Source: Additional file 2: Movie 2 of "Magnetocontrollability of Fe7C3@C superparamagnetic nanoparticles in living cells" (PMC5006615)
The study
The authors add carbon-coated iron carbide magnetic nanoparticles (MNPs) to cultured human fibrosarcoma cells (HT1080) and study how the particles behave in and around living cells, with and without a permanent magnet.

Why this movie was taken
It belongs to the live imaging of cells and MNPs with no magnetic field applied. Cells on glass-bottomed dishes were incubated with MNPs for 24 h for live imaging and filmed at 37 °C and 5 % CO2. This is a single-panel greyscale transmitted-light movie with no fluorescent marker; MNP agglomerates are drawn as black dots in the paper's sketches. The paper gives frame intervals of 10 min for long recordings (up to 72 h) and 1 min for short ones, but does not say which applies here. No clock or scale bar is visible in the first and last frames.

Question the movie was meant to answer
Without a magnet, how do HT1080 cells, their neighbours and the MNP agglomerates around them interact over time, and does the position of the agglomerates change?

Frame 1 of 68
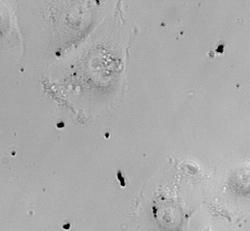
HT1080 fibrosarcoma cells are migrating tumour cells: in other studies they push out thin actin-driven lamellae, grip the substrate through adhesions, and pull their rear forward with actomyosin. They also take up particles by endocytosis or macropinocytosis, and motors then usually carry the vesicles along microtubules toward the nucleus. Here the cells share the glass with agglomerates of carbon-coated iron carbide, which stand out because they absorb light strongly. Without a magnet, large agglomerates that have settled should barely diffuse, so any substantial displacement would point to cells pushing, dragging or internalising them, or to medium flow.

At the start, the cells are well spread and look viable despite the particle load. The central cell has a broad, nearly transparent lamella around a thicker nuclear region, with refractile vesicles crowded beside the nucleus and a granular, ragged margin, probably ruffling membrane. Two small agglomerates lie over its cytoplasm, while larger ones rest on bare glass just beyond it. In the lower cell, several dark particles line one side of the nucleus, as expected for cargo in late endosomes or lysosomes, although a single transmitted-light plane cannot exclude particles stuck to the surface. The agglomerates on open glass provide an internal reference for whether movement depends on cell contact.

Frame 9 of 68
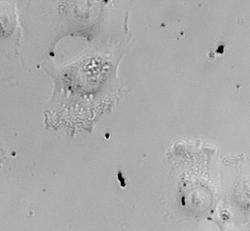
The cells are crawling, and they redistribute agglomerates without any magnet. The central cell's ragged margin is a ruffling front, which advances into open glass, probably by repeated actin assembly and folding back. Behind it, this cell and its upper neighbour draw apart, leaving a concave, taut-looking gap.

The clearest handling event comes early. A large agglomerate stays still on the glass until the ruffling front reaches it, then within one frame moves inward, against the cell's advance, by nearly a nuclear diameter. This fits adhesion and coupling to retrograde actin flow. One frame later it is gone, leaving no comparable dark body in the cell, so it was probably shed. A second large agglomerate, touching no visible cell but lying at the edge of the field, disappears in the same step; a brief disturbance of the medium could have removed both, or an unseen cell may have dragged this one out of view. A smaller agglomerate also stays put until the central cell's side nears it, then is drawn toward the cell body. Other uncontacted agglomerates stay put.

The lower cell also migrates, and its dark cluster keeps station beside the moving nucleus, as expected of perinuclear endosomal cargo, though firm surface attachment remains possible. A rounded swelling comes and goes at its front, perhaps a large ruffle, macropinocytic cup or bleb.

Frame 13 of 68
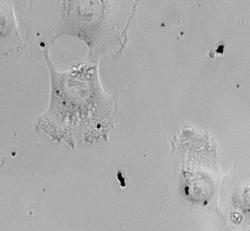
The central cell has captured an agglomerate from open glass without a magnet. The agglomerate stayed fixed until the ruffling front reached it, then within one frame moved inward against the cell's advance. That fits adhesion to the membrane and coupling to retrograde actin flow; whether it has been engulfed is still unclear. Uncontacted agglomerates nearby did not move, which argues against medium flow here.

Bright vacuoles multiply and enlarge behind this front, probably macropinosomes formed as ruffles close, while the two perinuclear particles travel forward with the nucleus. The front then splits into two lobes. Behind it, the cell remains linked to its upper neighbour by strands around a rounded, taut gap. Two agglomerates along that link move the opposite way, away from the central cell, so a neighbour's thin lamella or a recoiling tether is probably pulling them.

The lower cell keeps its dark cluster beside the advancing nucleus, and two trailing particles draw together and close in on the nuclear rear.

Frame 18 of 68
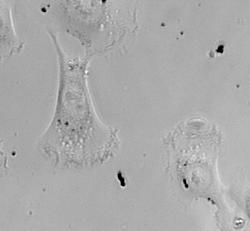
The central cell loses the agglomerate it had drawn in. The particle moves a little farther inward behind the ruffles, then disappears in a single step while its surroundings stay sharp. Uptake should not remove its absorbance, so it was probably held on the upper surface and shed, making "captured" too strong. By contrast, the two smaller particles advance faster than the nucleus and end up ahead of it, the rear one nearly catching its partner. This favours internal vesicles carried by motors or cytoplasmic flow.

The cell's two frontal lobes merge into one ruffling fan that nears the large agglomerate, which stays still. Its body narrows between concave edges, as expected under actomyosin tension. The left rear strand forks: its outer limb ends in a free-looking point, short of the upper-left agglomerates, but its inner limb still appears to border the closed gap and meet the neighbour, as does the right strand. Those agglomerates keep receding, in two large steps and then small ones. The slowing would suit tether recoil, but movement that continues over several frames also needs sustained pull, probably traction from the neighbour.

The lower cell broadens its front, with vacuoles and a curved ruffle. Its dark cluster follows the nucleus, but the trailing particles line up along the rear margin.

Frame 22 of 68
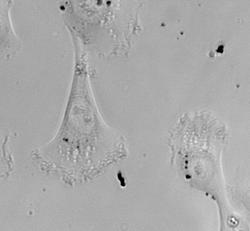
The central cell is becoming strongly polarised: its ruffling front spreads into a wide crescent while the rear thins into a taut tail, as expected if actin assembly drives the front and actomyosin narrows the trunk. Its right-hand link to the upper neighbour is lost early and the gap closes up, leaving the left strand running up to that neighbour as the main connection. The strand's tip and the upper-left agglomerate shift together toward the neighbour's body, so its retracting margin is probably hauling both.

In the lower cell, the perinuclear cluster separates into a row of particles beside the nucleus. This favours several vesicles, perhaps along a microtubule track, over one clump stuck to the surface. Its curved ruffle rounds up and disappears, possibly closing as a macropinosome. The central cell's two particles nearly touch, still ahead of the nucleus.

At the far left, another cell's ruffles reach an agglomerate that shifts and then vanishes, either shed or dragged out of view. Uncontacted agglomerates stay fixed, including the large one beside the central front.

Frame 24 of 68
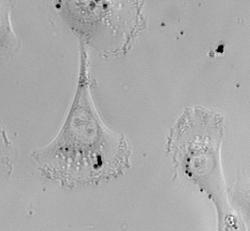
The central cell's ruffling front now reaches the large agglomerate that had stayed still on the glass. The cell pulls it off its spot in one frame and by the next has carried it back among the vacuoles ahead of the nucleus. This inward motion opposes the cell's advance, while uncontacted agglomerates stay fixed, so adhesion coupled to retrograde actin flow fits best. The agglomerate also turns and bends, as if under uneven traction. It could still lie on the upper surface, like the one apparently shed earlier.

The nucleus advances more than the leading edge while the tail thins to a narrow strand still reaching the upper neighbour. Granules in the tail follow forward, so rear contraction is probably moving the cell body. The two smaller particles touch and then separate, so they have not fused.

In the lower cell, the perinuclear row curves along the advancing nucleus and its rear clump resolves into two particles, supporting separate vesicles that travel with the nucleus.

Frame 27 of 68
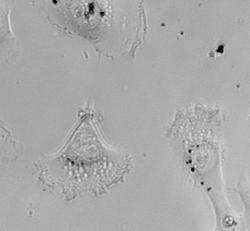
The central cell has broken its last link to the upper neighbour. The strand's far end first lets go, leaving a stub short of the neighbour. Within one more frame the whole tail collapses into a beaded knot behind the nucleus, probably elastic recoil plus actomyosin shortening, with bunched membrane at its tip. The nucleus was already advancing and does not lurch as the tail collapses, so this tether was probably restraining the body little. It now sits against the vacuole-rich zone, while the front spreads more slowly.

The large agglomerate straightens, then vanishes in one frame while neighbouring particles stay dark and sharp. As before, shedding from the upper surface fits better than engulfment, so these cells move big agglomerates without necessarily keeping them; the small perinuclear particles stay.

The neighbour's perinuclear agglomerates shift toward the former link as ruffles appear along that margin. In the lower cell, vacuoles spread ahead of the nucleus, and the particle row and trailing pair advance with it. Uncontacted agglomerates remain fixed.

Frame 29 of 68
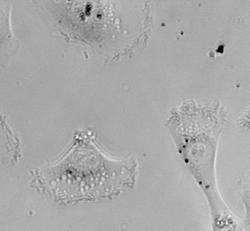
The central cell, now free of its neighbour, reshapes into a short, wide crescent. Its knotted rear moves forward much farther than either the nucleus or the leading edge, and the pull continues over both steps, so sustained actomyosin contraction fits better than leftover elastic recoil. The concave rear edges stay smooth and taut. The separate frontal ruffles join into a nearly continuous band that extends sideways, while vacuoles, probably macropinosomes, fill more of the lamella behind it. The small particles still travel just ahead of the nucleus.

In the lower cell, the perinuclear row advances with the nucleus but the trailing pair, which had been keeping pace, now hardly moves, so the gap opens. The pair is probably held in the narrowing rear, either on the surface or in vesicles not coupled to the nucleus.

The upper neighbour builds a continuous ruffling margin facing the opened gap. Its perinuclear agglomerates shift only slightly, and uncontacted ones stay fixed.

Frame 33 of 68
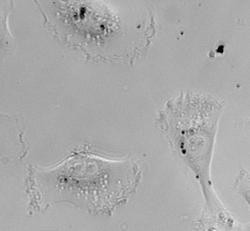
The central cell takes up its tail. The rear knot disperses over about two frames and the rear flattens into a smooth, taut arc close behind the nucleus, as expected if actomyosin tension lies along the edge and bunched membrane is resorbed. A granular fringe remains outside the arc and moves forward with it, so it is probably bunched membrane that is still attached. The cell's ruffling band then breaks up: a smooth concave bay opens between two lobes, so protrusion has stalled there locally. The left lobe reaches a small agglomerate that has not yet moved.

The upper neighbour spreads into the vacated gap, overrunning the leftover stub. Its margin reaches an agglomerate that had stayed fixed, which one frame later lies well inside the lamella. This repeats the contact-then-inward pattern in a second cell, supporting adhesion and retrograde flow; engulfment remains unproven. Uncontacted agglomerates stay put.

In the lower cell, the perinuclear row tightens while following the nucleus. The trailing pair does advance, more slowly, and separates toward opposite margins of the thinning tail, so the two particles are independent.

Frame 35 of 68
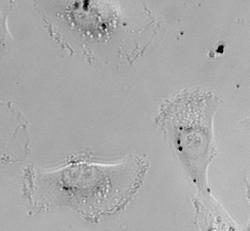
The central cell keeps hauling its rear forward: the taut arc flattens and moves farther than the nucleus or leading edge, as expected if actomyosin tension drives its retraction. The granular fringe behind the arc keeps travelling with it. The cell also widens, and the stalled bay becomes less distinct as its right lobe forms a continuous ruffling band. The agglomerate at its left lobe remains fixed, so contact alone does not guarantee capture. Its two nuclear particles move closer together.

In the upper neighbour, the captured agglomerate continues toward the perinuclear vacuoles but slows, extending the inward-transport pattern.

The lower cell's nucleus barely advances while vacuoles crowd its front. The trailing pair now reverses toward the tail as a connected cell's ruffling lamella comes up beside it. That cell may be pulling the tail, or the particles may be coupled to its retrograde flow. Isolated agglomerates stay put.

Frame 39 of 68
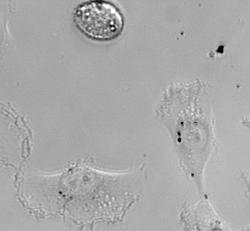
The upper neighbour withdraws from the glass and rounds up, most likely to enter mitosis. Its ruffles fade and its lamella thins inward over three frames, then the remaining body becomes a smooth, refractile oval within one more. In other cells, adhesion disassembly, cortical actomyosin and osmotic pressure drive this shape. The smooth outline without blebs argues against apoptosis, but only division would settle it. The captured agglomerate first joins its perinuclear particles, and dark particles remain within the rounded outline, consistent with internalised cargo, although surface attachment is still possible.

The central cell's rear keeps advancing, but its front rebalances: the right lobe withdraws while the left spreads and meets the far-left cell's ruffling margin. The agglomerate at that left lobe is no longer distinguishable, so its fate is unclear.

In the lower cell, the perinuclear row follows the nucleus forward. The trailing particles part ways: one resumes advancing while the other slips toward the neighbour along the thinning tail, confirming that they are independently coupled. Uncontacted agglomerates stay fixed.

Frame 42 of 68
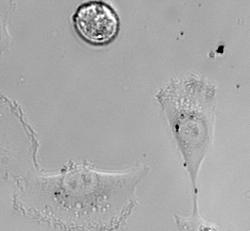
The upper cell completes its rounding: the oval becomes nearly circular with a thicker, more refractile rim, as expected if a contractile cortex and internal pressure raise it off the glass. Without blebs or fragmentation, mitotic entry remains the best reading, though no chromosome plate or furrow is visible. Its dark particles shift during rounding. One reaches the rim and forms a small bump there, so some of this cargo may be surface-bound or pressed against the cortex, weakening my case for internalisation.

The lower cell's front broadens, then one corner draws into a point as the nucleus advances. Its tail stretches into a straight strand as the connected neighbour's edge recedes, suggesting tension between them. The particle that had slipped toward that neighbour now reverses and moves forward, so its direction probably reflects this changing mechanical balance. Two nuclear-side particles become one elongated body, by clustering or overlap.

The far-left cell spreads its ruffling margin along the central cell's rear corner, while the central nucleus barely moves. Uncontacted agglomerates stay fixed.

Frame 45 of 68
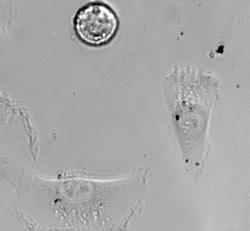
The lower cell breaks its link to the connected neighbour, repeating the central cell's earlier tail release. Its strand is still stretched one frame in, then is gone by the next, leaving a ragged, blunt rear, probably bunched membrane and retraction fibres. The tail particle was already moving forward before the break, advances about as far again during it, then stalls beside the other trailing particle. Active shortening therefore probably preceded release, with recoil adding little. The nucleus does not lurch, and the front draws in its pointed corner, becoming a narrower, streaked ruffling fan as it nears the large, still stationary agglomerate.

The central cell's rear arc straightens across the nuclear region, as expected of a contractile edge under tension, while the nucleus edges forward and its two neighbouring particles cluster into a curved body.

The upper cell stays round and bleb-free. Its rim bump enlarges, then disappears; whether that cargo moved inward or was shed is unclear. With no plate or furrow visible, mitosis remains unproven.

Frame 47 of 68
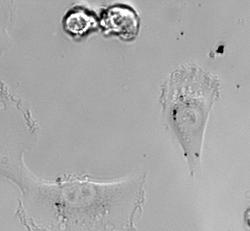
The upper cell divides, which settles mitosis as the reason for its rounding. It lengthens into an oval with flattened flanks, as expected when anaphase pushes the poles apart, and one frame later two daughters are joined only by a narrow waist. In other animal cells an equatorial actomyosin ring makes this furrow; abscission is not shown here. Small bulges on both daughters are probably the blebs that often relieve cortical pressure during cytokinesis. A heavy particle load therefore has not blocked division, but refractile contrast hides how the cargo was shared.

In the lower cell, the elongated body beside the nucleus resolves into a larger and a smaller particle, so it was a cluster, not a fused one. Nucleus and tail particles advance by similar amounts, farther than the ruffling front, while the rear tapers to a point.

The far-left cell's ruffles withdraw from the central cell's corner, leaving a smooth concave edge spanning the two, probably under tension. The large isolated agglomerate stays fixed.

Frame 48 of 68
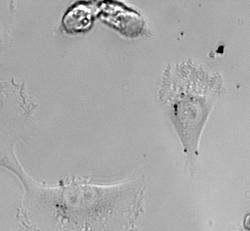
The upper cell's daughters begin returning to the glass while still joined. The right daughter lengthens away from the waist, and its outer end loses its dark, refractile rim and gains a faint fringe, as expected when mitotic rounding relaxes and adhesion and protrusion resume at the poles. The left daughter stays rounder and more refractile, so respreading is uneven. The bulges of the previous frame have largely smoothed, consistent with transient cytokinetic blebs. A narrow neck persists, so abscission is still not shown, and the cargo's division remains unreadable.

The lower cell's front breaks into a lobed, granular ruffling fan that edges forward. Its perinuclear particles advance with the nucleus, while the two rear particles move unequally and the tail beyond them thins, fitting continued rear contraction.

The far-left cell's ruffling margin pulls away and its link to the central cell narrows between deepening concave edges, strengthening the case for tension. The large isolated agglomerate remains fixed.

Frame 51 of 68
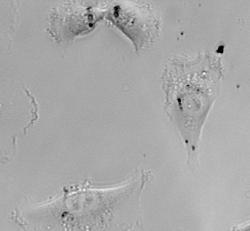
The upper cell's daughters flatten back onto the glass, and both carry dark particles, so division has shared the nanoparticle load. Each loses its refractile rim within about two frames and builds an outer ruffling margin, the left catching up with the right. Opposed fronts may now pull on the thin bridge; abscission is not evident. Particles cluster on the bridge-facing side of each daughter. Surviving rounding, furrowing and respreading fits endosomal cargo, without excluding surface attachment.

The central cell loses its link to the far-left cell: the neck narrows to a straight strand, then releases by the last frame, and the freed corner draws in. This third tether failure again follows visible thinning under probable tension.

The lower cell's ruffles sweep up a pale body beside the large agglomerate, which next appears to lie within the lamella, while the agglomerate stays fixed even as the front reaches it. Stronger attachment to the glass could explain that difference.

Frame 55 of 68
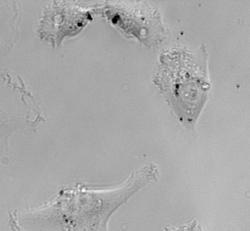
The lower cell now tears the large agglomerate off the glass, so my guess that strong attachment would hold it was wrong. The agglomerate moves inward across the advancing lamella over two frames, reaching the cell's side beside the nucleus, then vanishes within one. This repeats the contact, inward-transport and loss sequence, consistent with adhesion to retrograde flow and shedding from the upper surface. The pale body swept in earlier, probably the refractile body now beside the nucleus, remains. The cell's tail shortens, and its rear particles advance farther than nucleus or front, fitting rear contraction. The agglomerate's flank becomes smooth and taut as ruffling concentrates opposite.

The daughters spread outward but stay bridged, so abscission is still not shown. The left daughter's particles gather near the bridge, while the right's ruffles approach the lower cell.

The central cell draws a lateral corner into a ruffle-tipped arm as the adjoining margin hollows, suggesting competing protrusions under tension. Its nuclear-side cluster resolves into separate particles. Uncontacted agglomerates stay fixed.

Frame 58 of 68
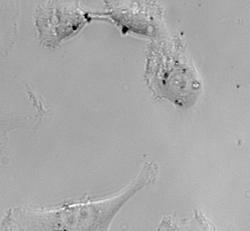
The lower cell meets the right daughter and keeps coming. Its ruffling front narrows to a point of contact within one frame, then broadens against the daughter's margin, while ruffles spread back along its free flank. Contact may be redirecting protrusion, but the nucleus and rear still advance, so this is not a clear stop or repulsion. The pointed rear rounds up and its two independent particles are drawn together, as expected if actomyosin contraction narrows the space they occupy. The perinuclear pair separates along the nuclear edge and the refractile body travels with the cell.

The daughters' bridge lengthens and thins into straight, parallel edges as the right daughter moves away, fitting tension from opposed migration; it is still unsevered. That daughter's large agglomerate leaves the bridge side and bulges at its concave margin, so surface attachment remains plausible.

The central cell's body shifts away from its arm, whose tip hardly moves and loses much of its ruffling: probably a trailing process now rather than a competing front. Isolated agglomerates stay fixed.

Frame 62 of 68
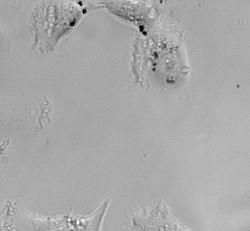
The lower cell keeps pressing toward the retreating right daughter, but its protrusion shifts to both free flanks: ruffles first flare on either side, then settle into a band along the left, while the contact zone looks comparatively smooth. This supports local contact inhibition of ruffling without stopping migration, since nucleus and rear still advance. Its right-hand ruffles sweep in a small particle that moves inward to the perinuclear particles and is probably kept, unlike the shed large ones. Beside the nucleus, the smaller particle separates into two.

The right daughter's large agglomerate slides along the trailing margin, then jumps to the junction with the lower cell and resolves into two pieces, favouring surface attachment. The daughters' bridge thins to a faint strand, with severing still unproven.

The central cell's arm behaves as a trailing process: it thins while its tip holds, then shortens sharply over two frames, probably by adhesion release and contraction. Two isolated agglomerates stay fixed, including one beside its former tip.

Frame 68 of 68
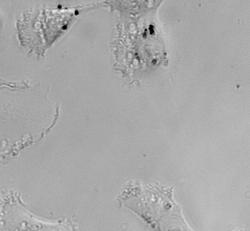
The lower cell turns rather than stopping at the right daughter: its left-flank ruffling band becomes the front, vacuoles (probably macropinosomes) fill the lamella behind it, and nucleus and rear shift that way as the opposite edge becomes smooth and taut. The daughter's large agglomerate crosses the junction within two frames, its pieces bunching together, and ends beside the lower cell's nucleus. That suggests transfer between cell surfaces, though overlap at the contact is possible. One perinuclear particle moves up to it while the smaller ones stay back, confirming separate handling.

The left daughter ruffles away from its sister, pulling the bridge straight; a strand still spans them, so abscission is never shown. The central cell's arm collapses into its body in one frame. A particle-carrying cell advances beside it, its pointed front broadening into a ruffling fan, while the far-left cell's long ruffles repeatedly form and vanish.

Two isolated agglomerates remain fixed to the end. Without a magnet, then, sustained agglomerate displacement here follows cell contact, while some abrupt losses remain unexplained.

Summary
HT1080 cells crawl by ruffling at the front and, probably through actomyosin, hauling in the rear. This machinery also moves nanoparticle agglomerates. The frames carry no clock, so times are frame numbers. The dividing cell takes about eight frames from rounding to furrow; one-minute frames would make mitosis implausibly short, so 10-minute intervals (about 11 h in all) are likelier, but this is inferred.

The central cell drew one large agglomerate inward at frame 3 and lost it by 4, polarised by 22, pulled in another at 23–24, then lost it and its tail link by 27. It retracted its rear into a taut arc by 35 and lost its link to the far-left cell by 51. The lower cell carried small particles beside its advancing nucleus, broke its tail link by 45, and swept in and lost another large agglomerate at 51–54. The upper cell rounded at 36–39, divided at 46–47, and respread as two particle-bearing daughters by 51, still bridged at 68. The lower cell met one daughter at 56–58 and turned by 68, when that daughter's large agglomerate lay beside the lower cell's nucleus.

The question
The movie answers this partly. Agglomerate positions do change without a magnet, and sustained movement follows cell contact. Agglomerates stayed fixed on the glass until ruffling fronts arrived, then moved inward, usually against the cell's advance (frames 2–3, 12–14, 22–24, 32–35, 51–53). This fits adhesion to retrograde actin flow, which carries surface-bound beads toward the nucleus in other fibroblasts (PMC5299216). Small particles travelled with nuclei (24, 39, 48). Two uncontacted dark spots held position from frame 1 to 68, though one is faint and may not be an agglomerate.

Neighbours stayed linked, separated under apparent tension, and shared contact zones (24–27, 45, 51, 58–68). The movie does not settle uptake versus surface binding, or explain the abrupt losses, including one at the field edge without visible cell contact (by frame 4).

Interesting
1. Four agglomerates were swept inward by ruffling fronts, then vanished within a frame (3–4, 14–15, 25–26, 53–54) and left no matching dark body in the cell, while the two smallest captures (33–36, 59–62) were not seen to be shed. Shedding from the upper surface is the likeliest reading; I am moderately sure. A simple size limit on retention is doubtful, because the upper cell carried a clump as dark as some of those lost for many frames (27–35), and in the paper's companion recording without a magnet a swept-in large agglomerate stayed on its cell for about nine frames. Whether cargo is already enclosed may matter more than its size. Z-stacks with a membrane dye, or quenchable surface-labelled particles, would test it.

2. A loaded cell divided, both daughters kept particles, and their bridge spanned roughly twenty frames (47–68). Division and sharing are clear. Delayed abscission is uncertain, because a late strand could be a retraction fibre and the frame interval is unknown. Particles need not be the cause: in HeLa cells, daughters pulling on the bridge delay abscission (PMC9730121), and these daughters migrate apart. Tubulin and midbody markers, compared with unloaded cells, would show whether particles affect abscission.

3. The right daughter's agglomerate moved to the junction, resolved into two pieces and ended beside the lower cell's nucleus (62–68), with its total darkness roughly unchanged, so it is probably the same body. This may be surface-to-surface transfer, so particle dose could be redistributed after exposure. My confidence is low to moderate, because the cells may simply overlap. Co-culturing loaded and unloaded cells with different membrane labels, imaged in three dimensions, would test it.

